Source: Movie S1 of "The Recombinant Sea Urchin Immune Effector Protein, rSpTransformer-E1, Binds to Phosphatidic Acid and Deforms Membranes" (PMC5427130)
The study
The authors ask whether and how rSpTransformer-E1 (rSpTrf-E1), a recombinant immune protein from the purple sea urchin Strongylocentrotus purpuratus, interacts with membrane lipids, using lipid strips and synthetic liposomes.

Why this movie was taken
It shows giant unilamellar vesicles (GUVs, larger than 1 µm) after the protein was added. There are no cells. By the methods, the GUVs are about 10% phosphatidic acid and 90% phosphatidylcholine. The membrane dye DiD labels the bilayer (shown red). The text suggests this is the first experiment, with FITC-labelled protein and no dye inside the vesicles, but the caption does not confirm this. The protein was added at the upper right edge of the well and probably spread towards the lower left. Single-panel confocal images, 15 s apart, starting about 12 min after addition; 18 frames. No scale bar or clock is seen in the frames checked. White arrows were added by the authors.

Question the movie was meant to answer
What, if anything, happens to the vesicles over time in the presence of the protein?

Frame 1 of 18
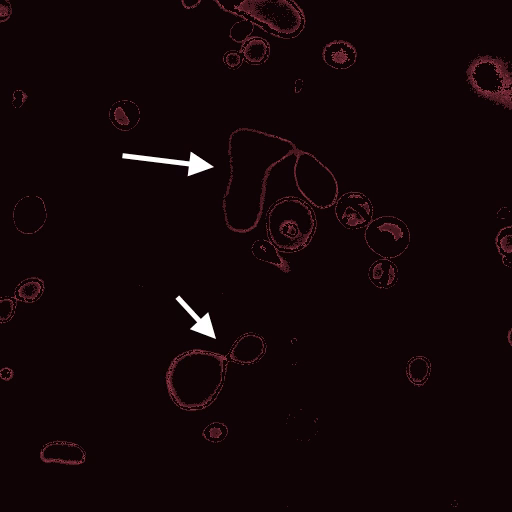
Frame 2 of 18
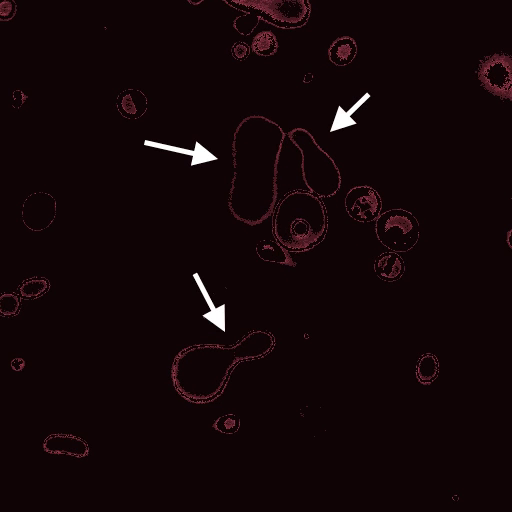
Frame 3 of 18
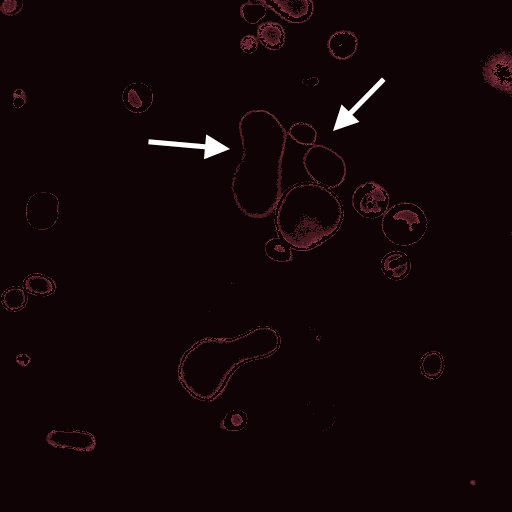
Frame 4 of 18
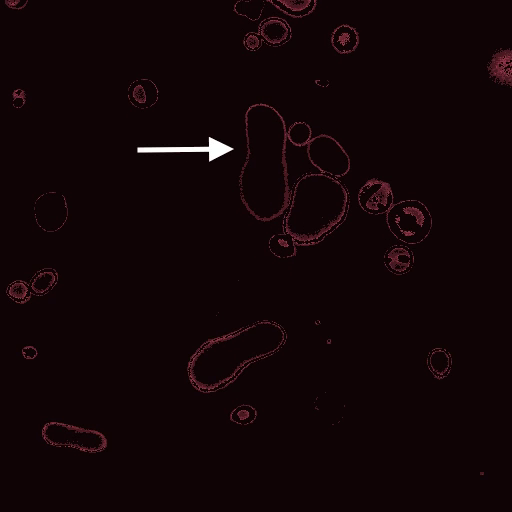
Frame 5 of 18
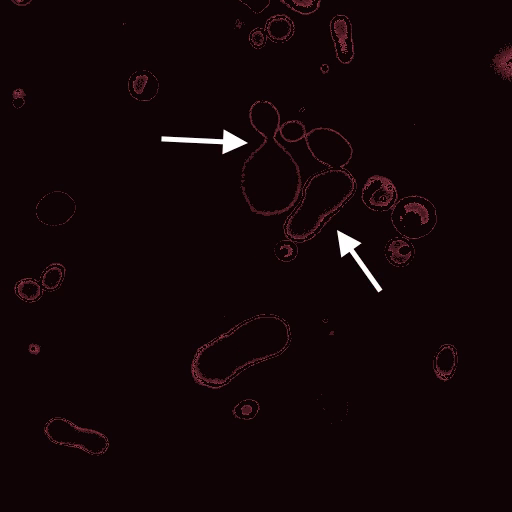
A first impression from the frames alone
Dumbbell, cigar, disc seen face-on, then sphere: one shape path that may explain both the apparent growth and the later shrinkage. Seen: the two lobes (roughly 43 and 24 contact-sheet pixels across) become a cigar, then a near-circle about 62 across at frame 9, then a smaller circle about 50 across at frame 18. Known: a bilayer stretches only a few percent before it breaks. Inference from a rough axisymmetric estimate: the lobes and the cigar need nearly the same area and volume, but a sphere as wide as frame 9 would need about 1.6 times the area and over twice the volume. An oblate disc that wide fits the original budget, and so, nearly, does the final smaller sphere. A prolate-to-oblate change followed by rounding would remove the need for the volume loss proposed in the notes. The inward bud is far too small to account for the shrinkage. An off-equator section in early frames is the main rival.

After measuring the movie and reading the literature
Vesicle's apparent growth and shrinkage may be flattening
One lipid vesicle that looks as if it swells and then shrinks may instead flatten into a disc and round up again while tucking membrane inward, but a single image plane cannot prove this and two neighbours show that tilting or movement out of the plane can mimic it.

Does the lower arrowed vesicle really swell and then shrink? Its slice does, in this one vesicle: 3893 px² as a necked pair, about 4200 as a cigar, 5658 at frame 9, 3809 at frame 18. A bilayer stretches only a few percent (established knowledge), so this must be geometry, membrane gained or lost, or a moving section. The test that would decide, its height, cannot be run on a single plane.

Read as bodies of revolution, frames 1-6 hold the same area and volume to 3-4%. A sphere as wide as frame 9 would need 1.55 times that area and 2.4 times the volume. A flattened body of the original area has 0.98 of the original volume (0.82-0.98 by edge choice), and frames 7, 8 and 10 come within 10%. A flattened stage is therefore my first choice, at about 60%.

The method itself is only partly supported. In the centre neighbour, the cigar matches the two near-spheres it becomes to 8%. In two others it fails: the lower-left vesicle's apparent area runs from 3118 to 5554 and back to about 3700, and the right one's from 2203 to 3032. The lower-left one visibly leaves the plane at one end, and the target has a one-sided smear at frames 6-9. One isolated vesicle stays constant, which excludes whole-field focus drift but not individual tilting.

The reader's last step does not hold as written. At constant area, a plain rounding vesicle would need 23% more volume by frame 18. The reader called the inward bud far too small to matter; two inner objects about 13 px wide appear at frame 10, one plainly open to the wall. If both came from this membrane they hold about 7% of it, and frames 12-18 then close to 0.98-1.07 (0.86-1.06 for other edges). Yet the same correction spoils frame 10 (0.63-0.86), and one bud leaves 14-15% too much volume. Later leakage or membrane loss is not excluded. I give the full conserved account about 30%.

The paper labels these events budding, fusion and invagination and shows an elongated vesicle rounding with inner membranes (Fig. S1, Fig. 3C), without any disc stage or area-volume budget. The shape path is known: prolate-oblate-stomatocyte-sphere in fatty-acid vesicles after base injection (PMC9224789). What may be new is one example in this lipid and protein system, and a hint that the centre vesicle runs the reverse order, whose own wide stage misses its budget by 26-29% in two frames. Nothing here tests the protein as the cause.

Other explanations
1. Tilted or off-middle section of a larger body at f1-f6, with shape change: about 25%. For: one-sided smear; lower-left vesicle loses one end out of focus at f7-f13 and becomes a circle, with large section changes. Against: f1-f6 constancy in the target; rigid tilt alone cannot take 112 px to 90 and then a 70 px circle. 2. Flattened stage, then real membrane or content loss: at constant volume, f18 needs only 0.88 A0; about 25%, compatible with the disc. 3. Flattened stage, then water entry (V +23%): about 10%. 4. Vesicle's own vertical drift after f9: about 15%; one stable neighbour excludes only whole-field drift. 5. True sphere growth: needs >50% more membrane in 45 s with no partner seen; <3%. (Rivals overlap.) Causes not separated: protein binding, local osmotic change from added liquid, adhesion, leaflet asymmetry from preparation.

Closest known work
Nearest: PMC9224789 (opened at search passages), a review stating that fatty-acid vesicles go prolate-oblate-stomatocyte-sphere after NaOH injection, and prolate-pear-two daughters after a pH rise. Same order of shapes; differs in lipid and trigger. Left as new: only a possible example in PA:PC vesicles with rSpTrf-E1, in 1 vesicle, without 3D proof. PMC8785185 (opened at passages, 25): osmotic sphere-to-prolate change and inward daughter vesicles on reversal. PMC12550850 (opened at passages, 24): weak adhesion flattens deflated vesicles into discs, with cigars near reduced volume 0.9. PMC9878720 (opened at passages, 32): DNA nanostars give stomatocytes or dumbbells. PMC6081385 (opened at passages, 36): electroformed charged vesicles carry leaflet asymmetry and inward buds without protein. PMC5491942 (opened at passages, 28): same group's review, same event classes, no geometry. PMC6096984 (search result only, 26): light-driven buds form and retract.

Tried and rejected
Rejected: whole-field focus drift (1 stable isolated neighbour); sphere at f9 (13); final simple sphere at unchanged area and volume (13, 37); pure rigid rotation (13). Tests that came out against: body-of-revolution budget in lower-left and right vesicles (37); bud correction at f10 (37); centre vesicle wide stage (29, 30). Failed measurements: left bean-to-pair vesicle segmentation (18); second bud diameter after f11 (37); first bud script (22). A biconcave-disc fit was not run. Off-topic searches: 16, 19, 27, 35.

